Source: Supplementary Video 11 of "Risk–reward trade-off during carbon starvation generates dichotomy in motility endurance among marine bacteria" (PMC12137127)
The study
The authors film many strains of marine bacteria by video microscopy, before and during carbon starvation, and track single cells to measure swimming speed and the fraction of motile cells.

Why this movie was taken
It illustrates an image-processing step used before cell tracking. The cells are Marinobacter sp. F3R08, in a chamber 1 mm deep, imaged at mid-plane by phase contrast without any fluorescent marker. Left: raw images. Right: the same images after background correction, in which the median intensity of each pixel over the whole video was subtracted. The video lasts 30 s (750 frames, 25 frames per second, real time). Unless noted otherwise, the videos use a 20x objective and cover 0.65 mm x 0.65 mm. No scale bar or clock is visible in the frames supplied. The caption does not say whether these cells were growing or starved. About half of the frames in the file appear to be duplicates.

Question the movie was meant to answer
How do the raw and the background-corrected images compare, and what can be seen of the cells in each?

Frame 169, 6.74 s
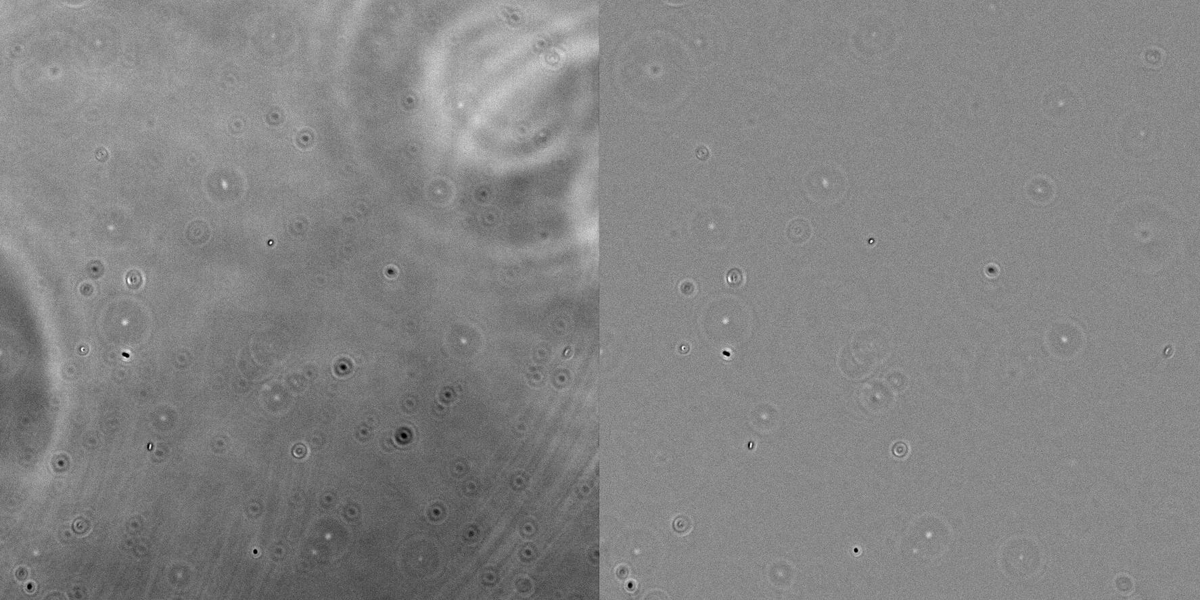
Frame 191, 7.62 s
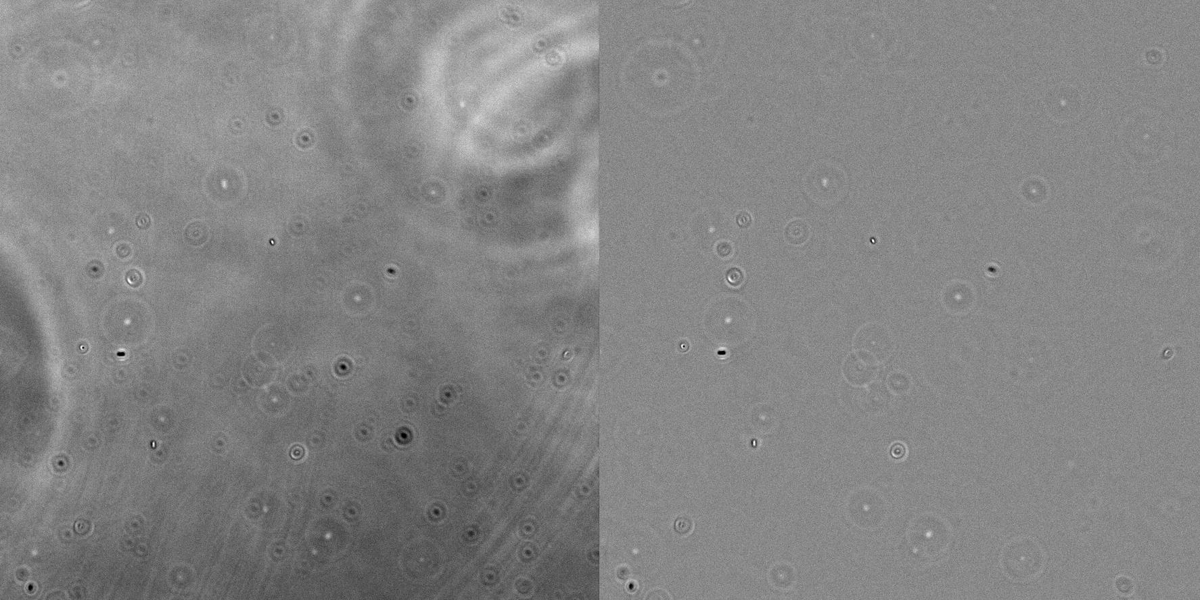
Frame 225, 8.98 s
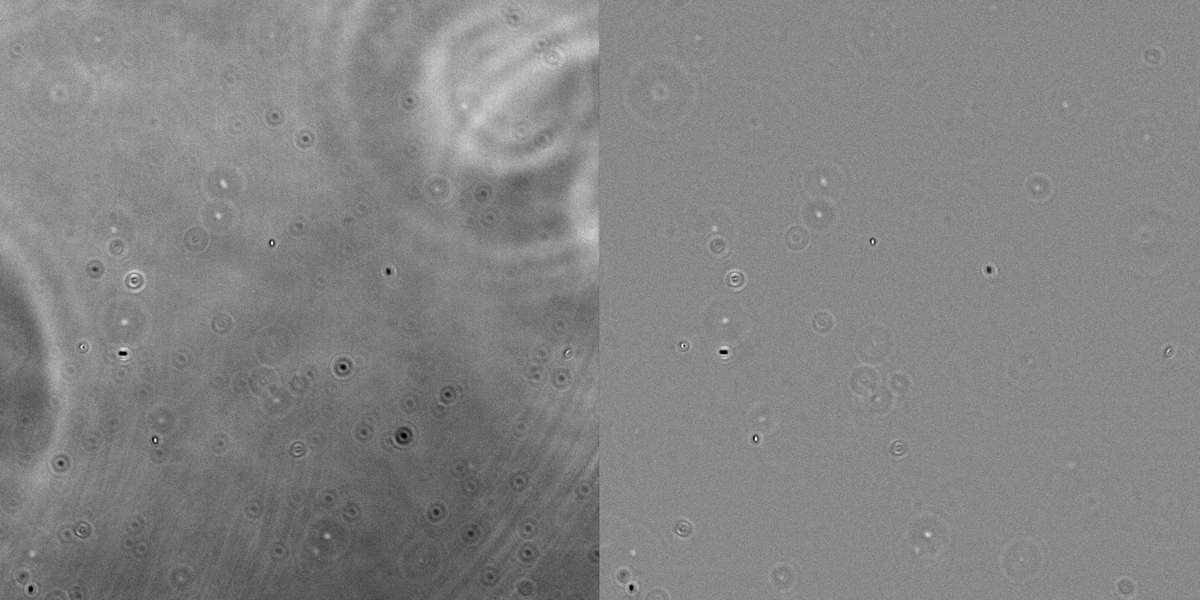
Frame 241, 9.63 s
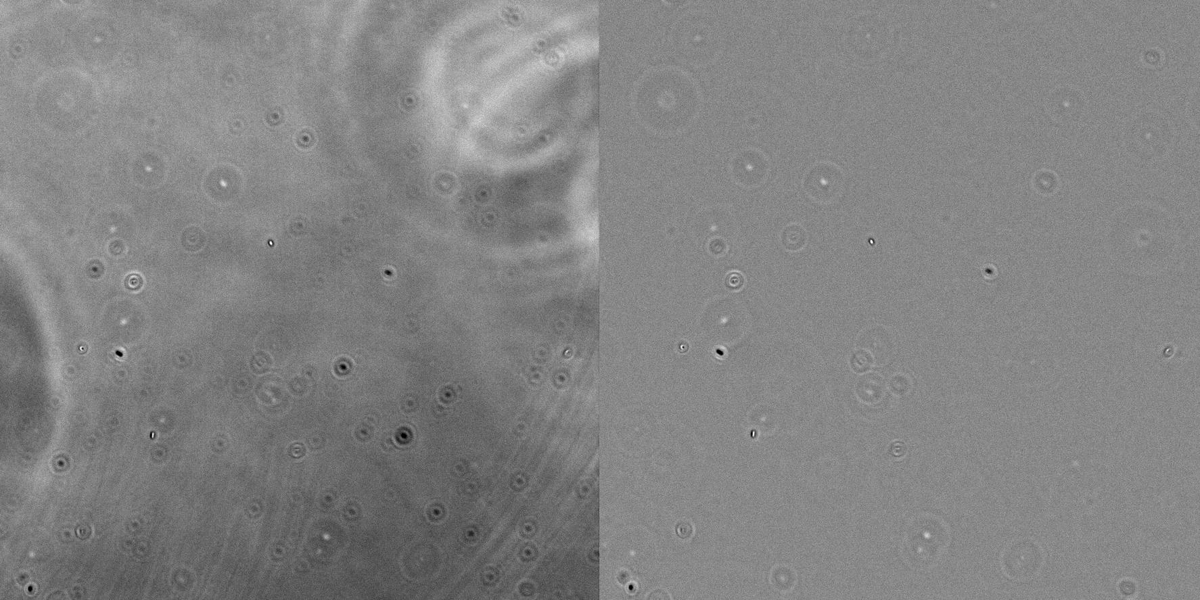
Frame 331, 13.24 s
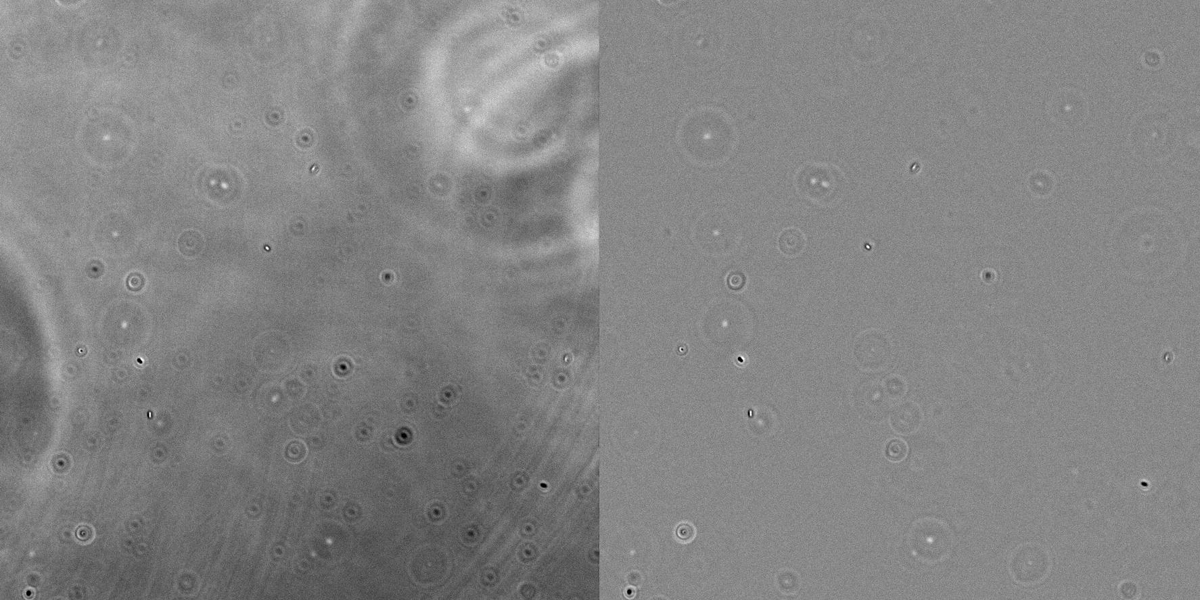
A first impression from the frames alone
One cell crosses depth slowly and steadily for about 17 s, then moves in-plane and nearly stops. The notes treat this as separate sightings (a corner cell drifting 11 µm, a runner's neighbour coming into focus). On the contact sheets it looks like one cell. Its ring is very wide at about 8.5-11 s, shrinks almost monotonically at 12-22 s, closes to a dark body at about 23-24 s, then turns bright-centred and ringed, so it crosses the focal plane. For much of 13-20 s it moves only a few µm/s sideways. From about 20.5 s its in-plane speed rises to near 20 µm/s, then falls below 10 µm/s after about 25 s. The bright-ringed cell next to it keeps its ring size, so bulk vertical flow or stage focus drift does not explain the change. Sinking of so small a cell should be much slower. Inference: a slow swimmer aimed mainly along the optical axis, which two-dimensional tracking would score as nearly immobile and later as a swimmer that stops. Holding an axial heading for so long is also notable against Brownian reorientation, and could hint at a vertical cue such as oxygen or light.

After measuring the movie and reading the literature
A slow bacterium corkscrews steadily through the depth
One slow marine bacterium kept moving towards the focal plane for about 20 seconds and then crossed it, while its image circled about once per second, so a flat movie shows only part of its movement.

What could not be tested comes first. There is no depth calibration, the authors' tracker was not run, and the other movies opened were unusable for this (0 of 4). Everything below concerns one cell in one movie.

The observation holds. A single Marinobacter F3R08 cell in the upper left can be followed through the whole movie. Its defocus ring shrinks in 21 of 21 one-second steps, from 47 to 11 px; it becomes a dark rod, inverts contrast near 26 s and re-opens as a ringed cell. It crosses the focal plane. Of 15 neighbours, 12 keep their rings within 2.5 px; the others are a slow drift, a tracking failure and a second slow mover. Flow, focus drift and sinking are therefore unlikely, though only two controls are nearly as far out of focus.

The first reader missed a wobble. The cell's image circles at about 0.7-1.25 Hz, in one sense early and as a to-and-fro line late. None of 5 neighbours does this; their power in that band is 27-68 times lower. In focus, the body swings from frame to frame. I infer a corkscrewing, flagellum-driven cell; the drive is untested. Sampling at 12.5 Hz does not exclude a faster, aliased rotation, and part of the early circling may be optical. An orientation spectrum did not separate this cell from other slow cells.

The interpretation is only partly supported. The cell moves sideways at 13-18 um/s between 8 and 12 s, and the axial component dominates in 68% or 22% of frames depending on the assumed calibration. The expected trade-off between in-plane and axial speed is absent (correlation -0.09). Nor would 2D tracking simply call it immobile: with a window like the paper's, the wobble lifts its speed to 16.5 um/s, above the 12 um/s cutoff; only longer averaging brings it to 11. A vertical cue has no support: of two slow cells changing depth, one goes one way and one both ways.

The paper uses this movie to validate background subtraction (Supplementary Fig. 1). Its peer-review file concedes that vertical motion makes 2D speeds too low by up to about 30%, after Taute et al., who state the projection problem and track bacteria in 3D by their diffraction patterns. Helical bacterial paths are also known. What is left is one slow wobbling swimmer with about 20 s of one-way depth change. A distinct slow state is possible, but one cell of unknown growth state, within the slow shoulder of the strain's histogram, cannot establish it.

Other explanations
1. Sinking or floating: ~3%. 12 of 15 neighbours keep their rings; the cell travels 179 um in-plane.
2. Flow, stage or focus drift: ~2%. Neighbours drift ~10-35 px in 30 s with stable rings; only 2 controls are as deep as ~38-40 px, so a local deep flow is less well excluded.
3. Two cells linked: ~3%. Continuous track and kymograph, least sure in the first 1.5 s.
4. Shear-driven tumbling: ~2%. 5 of 5 neighbours lack the circling.
5. Wobble aliased from a faster rotation (kept sampling 12.5 Hz): ~8%. A real 2-3 px orbit at 11-14 Hz would need ~150-280 um/s, but part of the orbit may be optical (it falls from 3.2 to 1.5 px rms towards focus). The smooth swing in a check is also sampled at 12.5 Hz and cannot settle it. This would change the wobble rate, not the depth crossing.
6. Vertical cue: <10%, untested. Of 2 slow cells seen changing depth, 1 goes one way and 1 both ways; the sign of z is unknown.
7. Contaminating small flagellate: ~4%. Body size matches other cells.

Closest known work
Nearest: PMC4659942 (Taute 2015; passages opened). 3D tracking from phase-contrast diffraction patterns; says a cell moving perpendicular to the plane cannot be told from a stationary one in projection. Same optics and same bias; differs in having a calibrated library and other species. 
PMC3909247 (P. aeruginosa, holographic 3D; passages opened): helical and pseudohelical paths, 2% and 6% of the time. Same kind of path; rotation rate not compared. 
Not opened: PMC7617974 (Chlamydomonas rolling at 1-2 Hz; abstract only); the Caulobacter helical-motion paper (a reference in PMC4659942). 
Left as new: one F3R08 cell with a ~1 Hz wobble and ~20 s of one-way depth change.

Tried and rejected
Came out against the reading: (a) constant 3D speed: correlation -0.09. (b) Orientation spectrum: the target's peak (-0.90 Hz) holds only 5% of power; another slow cell has 12% at 0.33 Hz, and c82,350 peaks at -1.3 Hz with 2%. This test does not discriminate; the wobble claim rests on centre motion and the frame series. (c) 'Scored as nearly immobile': with a ~0.24 s window, close to the paper's 5 frames, the mean 2D speed is 16.5 um/s (13.5 at 13-20 s), above 12, because wobble adds path; averaging over 1.04 s gives 11.3 overall, 5.2 at 4-7 s, 8.1 at 13-20 s. 5 neighbours give 3.2-4.5 and 1.9-3.2. The authors' tracker was not run. 
Weak: runner speeds (median 68 um/s) come from links limited to 3-12 px per step, so are at least 41 um/s by construction; not used as evidence. 
Failed: phase correlation for drift gave inconsistent values. Automatic ring slopes for (190,425) and (125,150) were mis-tracked and replaced by kymographs.

